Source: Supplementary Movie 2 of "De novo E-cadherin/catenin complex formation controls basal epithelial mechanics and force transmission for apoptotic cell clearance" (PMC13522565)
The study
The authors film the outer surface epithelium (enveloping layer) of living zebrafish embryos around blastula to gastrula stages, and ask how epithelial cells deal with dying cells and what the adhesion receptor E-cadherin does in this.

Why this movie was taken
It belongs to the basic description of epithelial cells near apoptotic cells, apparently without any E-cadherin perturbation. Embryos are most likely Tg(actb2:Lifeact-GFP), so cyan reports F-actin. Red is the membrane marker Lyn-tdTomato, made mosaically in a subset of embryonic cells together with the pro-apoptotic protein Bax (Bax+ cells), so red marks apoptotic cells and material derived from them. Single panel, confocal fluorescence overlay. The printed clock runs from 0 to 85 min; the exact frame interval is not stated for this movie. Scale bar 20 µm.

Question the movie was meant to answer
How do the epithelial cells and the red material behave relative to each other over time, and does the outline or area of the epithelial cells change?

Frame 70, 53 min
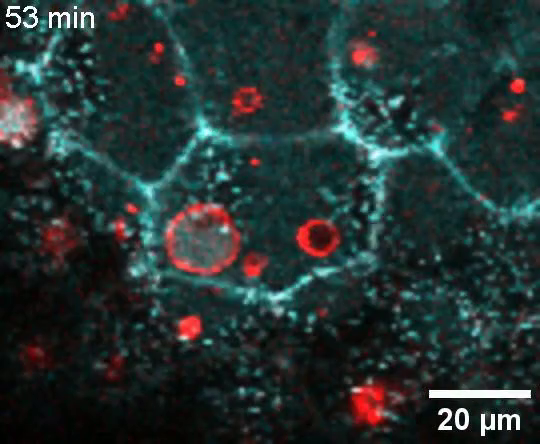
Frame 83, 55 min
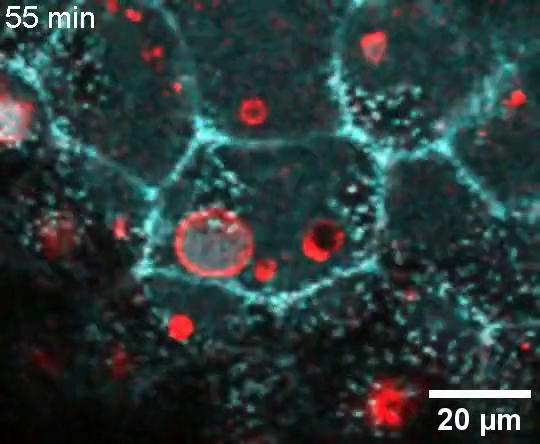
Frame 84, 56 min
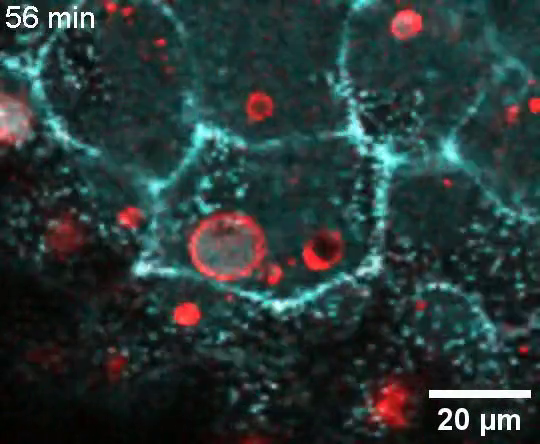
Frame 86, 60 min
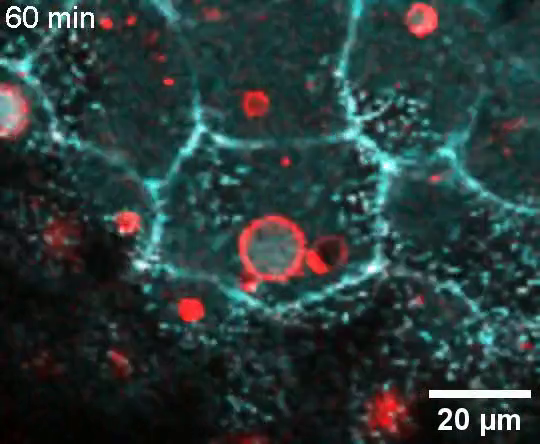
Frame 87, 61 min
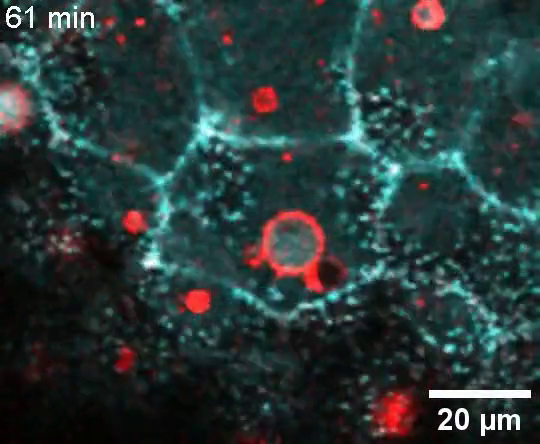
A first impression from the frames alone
The Lyn-tdTomato ring changes into a dense cap beside a nearly unlabelled dark compartment about 40 min after arrival. Seen: the body is a closed ring of about 8 µm from 15 to 53 min, with a rather thick rim by 41-51 min. At 55 min the Lyn-tdTomato lies mostly in a crescent on one side. By 60 min it is a compact cap next to a dark compartment with only a dim rim, and this persists to 85 min. The cap is already forming before the larger body touches it, so contact did not start it. The notes favour rotation or a new section, but a uniform ring should not look permanently one-sided after simple rotation, and the arrangement holds for 30 min. Inference: the corpse membrane may have ruptured or peeled away from the phagosome wall and collapsed to one side, leaving a fluid-filled compartment. That would be a late stage of corpse breakdown, following the earlier loss of luminal Lifeact signal. Two joined vesicles coming into section remain possible.

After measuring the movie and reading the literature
Engulfed cell fragment's coat shifts to one side
In one fish embryo skin cell, the labelled coat of a swallowed dead-cell fragment looked like an even ring for about 40 minutes, then within a few minutes appeared as a lump beside a dark bubble and stayed so for half an hour; whether the coat moved or the fragment merely turned could not be tested.

The test that would decide this finding, the z-stack through the body, is not in the published movie, and there is no host-membrane label. What follows is one body in one plane: 1 of 3 ring-shaped bodies measured, with no clean repeat in five other movies opened, two of which were real opportunities to see it.

Epithelial cells of the early zebrafish embryo swallow fragments of dying cells. One such fragment, outlined by Lyn-tdTomato, enters the central cell at about 10 min and by 15 min is a closed ring. From 15 to 51 min its outer diameter stays near 8 µm and its rim is fairly even, while the dark lumen appears to widen from about 2-3 to 4 µm. At 53 min the lumen is off centre; at 55-56 min the red is a crescent; by 60 min it is a cap beside a dark compartment with a dim rim. This lasts to 85 min. The large body that later touches it is still about 10 µm away at 55 min, so it did not start the change. The two comparison bodies keep their rings, so a display fault is unlikely. The observation is confirmed.

The interpretation is not. Ordered intermediates and a long ring phase favour a real rearrangement of the coat, which I put at about 48%. Several measurements go the other way. Red area and total red in the plane fall; haze over the lumen falls; the cap's axis swings by about 60 degrees within minutes, so the body can turn; the crescent is at first almost as wide as the ring, as a cup turned on its side would be; and in the control movie MOESM9 one crescent goes back to a ring. A turn or a new section together are about as likely. Rupture and peeling from the phagosome wall are untested, and a membrane collapsing inside an unchanged 8 µm vacuole fits the sizes poorly.

The paper uses this film to show that apical area is unchanged during uptake and measures phagosome size only. I found no comment on the event in the text, legends, Supplementary Fig. 1 or review passages read; main figures were not provided and Supplementary Fig. 2F was not viewed. Internal membrane breakdown of an engulfed corpse is known from worm polar bodies (PMC11581207). What remains new is only the in-plane ring-to-cap sequence in one body: worth a look in the original stack, not yet a finding about corpse digestion.

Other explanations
1. Rotation or tilt of an already cup-shaped body, about 30%. For: a cup seen end-on gives a ring and side-on a crescent; the crescent is at first almost as wide as the ring; the cap axis turns in the plane; lumen haze drops; a crescent reverts in MOESM9. Against: concentric ring for 38 min while the body drifted; the cap is about 6.1 µm wide at frame 85, narrower than an 8 µm ring unless the section is off-axis. Not excluded.
2. New section, or two joined vesicles coming into view, about 14%. For: 1-2 µm slice spacing, falling red area. Against: large-body size changes little; continuous intermediates. Not excluded.
3. Docking or fusion of a small neighbouring red body as the cap, about 8%. For: specks nearby at 55-58 min. Against: the lumen is off centre by 53 min within the original outline, and red falls instead of rising.
4. Contact with the large body as trigger: rejected, gap about 10 µm at 55 min.
5. Repeated frames, general bleaching or display change: rejected.

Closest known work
Nearest opened: PMC11581207 (passages). C. elegans polar bodies engulfed by blastomeres have their membrane broken down inside the phagolysosome about 10 min after uptake, scored indirectly by histone dispersal. Same: engulfed corpse changing inside a non-professional embryonic phagocyte. Differs: worm, non-apoptotic corpse, timing, and no ring-to-cap change in the passages read; breakdown is not shown in our movie. Left as new: only the in-plane ring-to-cap sequence in 1 zebrafish epithelial phagosome.
Not opened, titles or abstracts only: PMC11212964 (preprint of the same), PMC5087666 (midbody degradation), PMC9813420 (review, tubulovesicular breakdown), PMC13250125 (gastrosome), PMC10776997 (yeast vacuole domains, analogy only). The group's earlier epithelial-clearance paper (reference 8 of the source) was not found and not read; it may show such bodies.

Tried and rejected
Corpse membrane collapsing inside an unchanged 8 µm vacuole: poor fit. Triggering by the large body: rejected on distance. General display change: rejected on two other bodies. The small upper ring becomes a filled, irregular blob at 65-75 min, without cap plus dark compartment: not counted as a repeat. Discarded values: cap width 10.2 µm at frame 86 (mask merged with the large body); lumen 0.0 in frames 39, 40 and 43 (threshold failures). The early lumen widening depends on a brightness threshold and could partly reflect depth.

